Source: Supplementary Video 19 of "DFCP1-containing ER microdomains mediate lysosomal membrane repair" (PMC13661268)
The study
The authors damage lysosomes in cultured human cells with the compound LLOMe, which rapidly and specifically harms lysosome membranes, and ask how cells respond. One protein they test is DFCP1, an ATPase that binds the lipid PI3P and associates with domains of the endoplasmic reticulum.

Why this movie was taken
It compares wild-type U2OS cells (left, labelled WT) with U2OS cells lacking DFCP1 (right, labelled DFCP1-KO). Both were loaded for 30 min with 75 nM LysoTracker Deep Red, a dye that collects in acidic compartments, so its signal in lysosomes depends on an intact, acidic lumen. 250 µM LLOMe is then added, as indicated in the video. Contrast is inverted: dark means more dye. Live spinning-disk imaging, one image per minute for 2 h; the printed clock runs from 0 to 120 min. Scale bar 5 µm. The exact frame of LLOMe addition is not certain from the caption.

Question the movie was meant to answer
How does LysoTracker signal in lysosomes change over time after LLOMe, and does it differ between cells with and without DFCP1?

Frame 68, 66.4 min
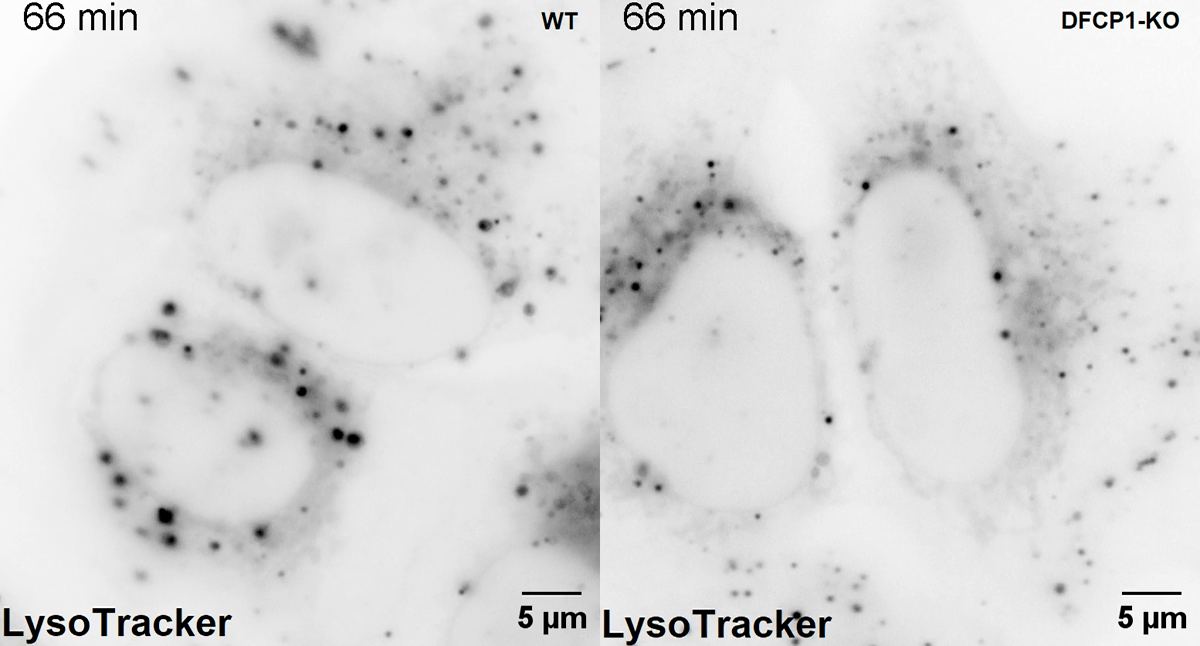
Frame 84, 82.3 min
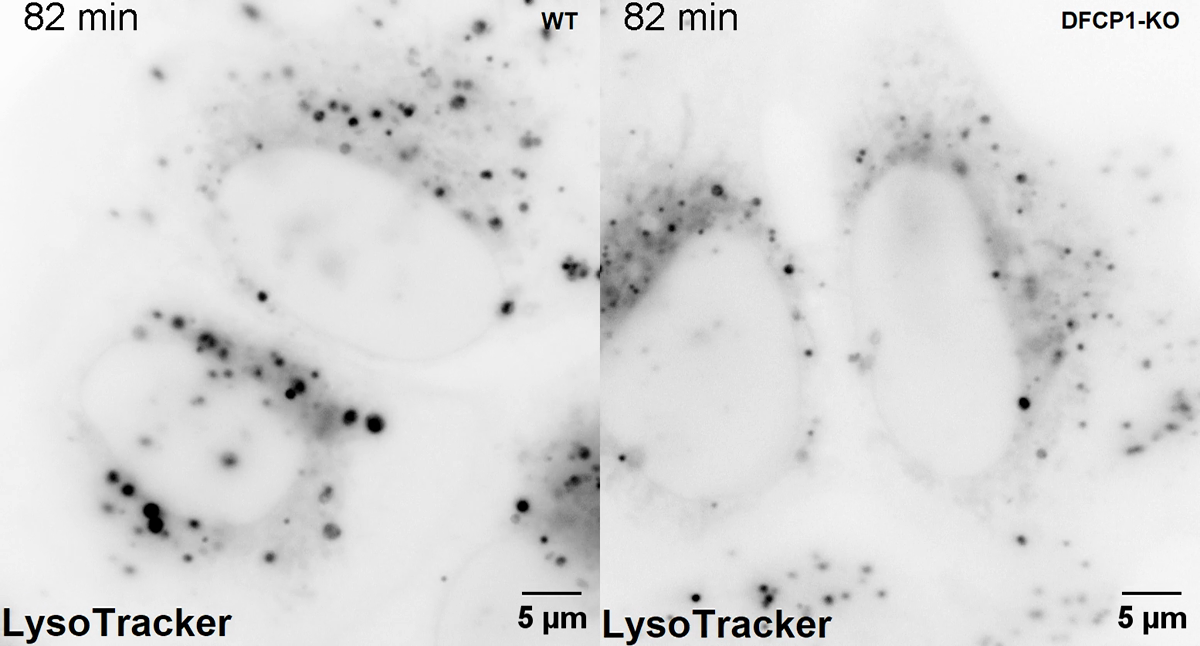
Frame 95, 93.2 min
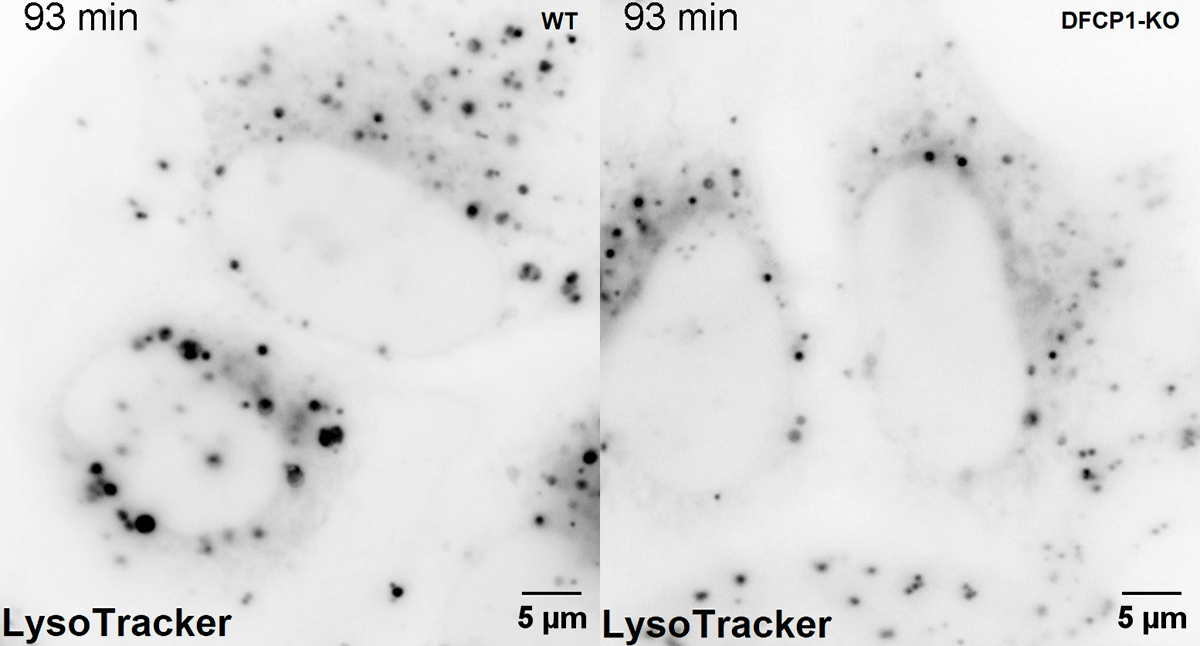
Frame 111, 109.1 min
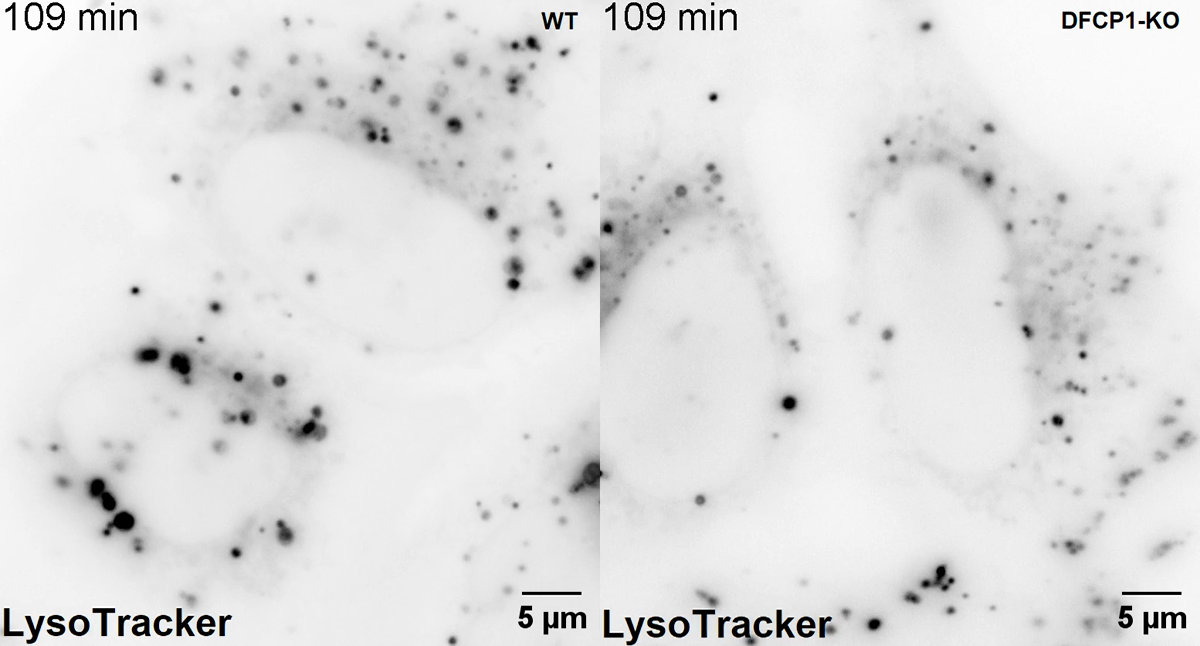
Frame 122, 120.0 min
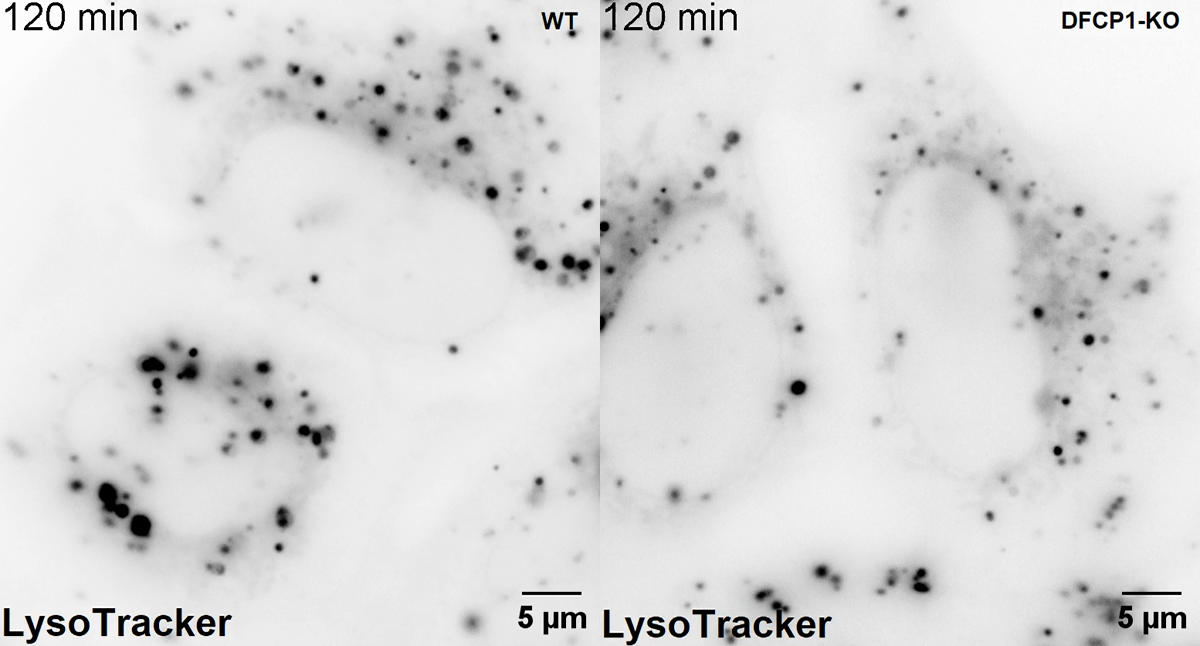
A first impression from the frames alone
A large rim-labelled vacuole gains dye while intense small lysosomes gather against it. Seen: at about 99-102 min a round compartment, clearly larger than nearby lysosomes, has a labelled rim and a pale lumen. By 106 min it is darker inside and intense small puncta are pressed against its lower side. At 109 min a dark body sits near the same place at the panel edge, and by 113 min it has left view. The notes do not describe it. Inference: this could be a swollen damaged lysosome, or a lysophagic or macropinocytic vacuole, re-acidified by fusion or brief contact with intact acidic lysosomes. That would be rescue by content or V-ATPase delivery rather than by resealing alone. Overlap in depth, or a vacuole turning or shifting in focus, could look the same. It is one event close to the field edge.

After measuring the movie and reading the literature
A large ringed vacuole seems to darken
In one cell, about 100 minutes into a movie of drug-damaged lysosomes, one large ring-shaped compartment darkened with acid-sensing dye while small dark lysosomes lay against it, but a second, darker ring lying over or inside it accounts for much of the change, so filling by contact or fusion is not shown.

Missing first: no z-stack, lysosome marker or damage marker exists for this event, a ring survey gave no output, and the paper's figure images were not available. Cause and identity are therefore untested.

LLOMe-damaged lysosomes lose LysoTracker and regain it over two hours; the source paper counts bright puncta to follow this. The event here is one vacuole in one wild-type neighbour cell at the panel edge.

What is seen: a blurred disc sharpens at frame 101 (99 min) into a ring about 2.3 µm across. Small dark puncta lie at its lower left, then along its lower side from frame 103. Lumen reads 105, 115, 128, 146 over frames 101-104, while background reads 58, 68, 68, 77; net gain is 47 to 69, with none in the first minute. The panel did not darken overall.

The first reader missed that two outlines are present from frame 106: a dark ring within a larger pale one. The later, stronger darkening was measured on the dark ring. The pale crescent, net of background, is 31, 39, 45 and 69 at frames 106-109, so it does not exceed the frame-101 lumen until the last reading. This weakens the claim that the original vacuole filled, and favours overlap more than I first allowed. Against overlap, the outlines stay together for about five frames while moving.

Fusion with the docked lysosomes is neither shown nor excluded. No punctum is seen to vanish into the ring. A grey punctum already overlaps it at frames 99-100, when focus is poor, so the order of contact and darkening cannot be settled.

One vacuole in one of four other movies behaves similarly. In Video 20 a ring carries a dark body that changes position within the outline in six valid early fits. Its rim signal rises from 44 to 143. No bright outside punctum is attached in 16 sampled frames, though one lies nearby at frame 40. Lumen readings away from the body are not monotonic. Docking followed by filling was seen in none of the four.

The likeliest reading, at about 0.4, is a swollen endolysosome with an inner or attached vesicle recovering dye; projection is close behind at 0.35, fusion rescue 0.15. Nearest opened work, PMC7224388, already states that lysophagy needs fusion with functional lysosomes and shows vacuoles holding smaller ones after LLOMe. PMC10702834 shows vesicles inside swollen endolysosomes. What remains new is small: time courses of two vacuoles, one of them ambiguous.

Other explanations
1. Two separate vacuoles overlapping in projection, with focus change: about 0.35. For: the ring comes into focus f98-101; the strongest late signal belongs to the second ring; the pale crescent gains little net signal until f109; f104 may already be the second ring. Against: containment of outlines and shared movement over about five frames; the small rise at f101-103 in one sharp ring.
2. Fusion or contact with intact acidic lysosomes (the first reader's idea): about 0.15. For: the main net rise comes after puncta lie against the ring (f101-103), and a grey punctum already overlaps it at f99-100, so I cannot say the rise precedes contact. Against: no punctum is seen to vanish into the ring at one frame per minute; the Video 20 vacuole darkens with no bright outside punctum attached in 12 sampled frames from f48 to f92, and at f98, 104, 110 and 120. One punctum does lie just outside it at f40, about 20 min before its rise; contacts between samples are not excluded.
3. Macropinosome or late endosome maturing independently of damage: about 0.1. No marker tests it.
4. Display scaling, splicing or bleaching: rejected.

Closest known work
Nearest opened: PMC7224388 (Eriksson 2020; passages). Same: LLOMe, LysoTracker lost within a minute and later recovered; states that lysophagy requires fusion with functional lysosomes to restore pH; electron microscopy at 8 h shows large vacuoles holding small vacuole-like structures. Differs: fibroblasts, LLOMe up to 1 mM or more, no time course of one vacuole. 
PMC10702834 (Ogura 2023; opened, passages). Same: microlysophagy, with intraluminal vesicles in swollen endolysosomes after lysosomal stress. Differs: EGFP-TRPML1 marker, no dye filling of one vacuole.
Not opened, abstract only: PMC11599452 (acidification depends on incoming vesicle fusions, TRPML1 setting), PMC8523161 and PMC10558291 (lysophagy).
Left as new: only minute-by-minute views of two vacuoles, one ambiguous.

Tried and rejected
- Ring detector across all movies: no output, so no frequency and no WT versus KO claim.
- First circle fit: saturated by clipping in Video 20, discarded there. Second fit: fits at the lower bound R=6 (f32-36, f60-78) lock onto the dark body and are discarded. Main-movie fits at f104-109 switch between outlines and are not used as a size trend.
- My earlier wording that the dye rise began before firm contact is withdrawn: those frames are out of focus and a grey punctum already overlaps the ring at f99-100.
- My earlier use of the raw crescent brightness as support is withdrawn: after background subtraction it counts against filling of the outer ring until f109.
- Video 7 (4 frames) and Video 8 (7 frames): no equivalent seen; weak absence. Video 9: a ring with a pale centre at sampled frames 100-120, gain not measured. Video 9 shows a LLOMe card; from the caption order it is probably SAR405 plus LLOMe (inference), where vacuole swelling is expected (established knowledge).
- No untreated movie was examined as a negative control.

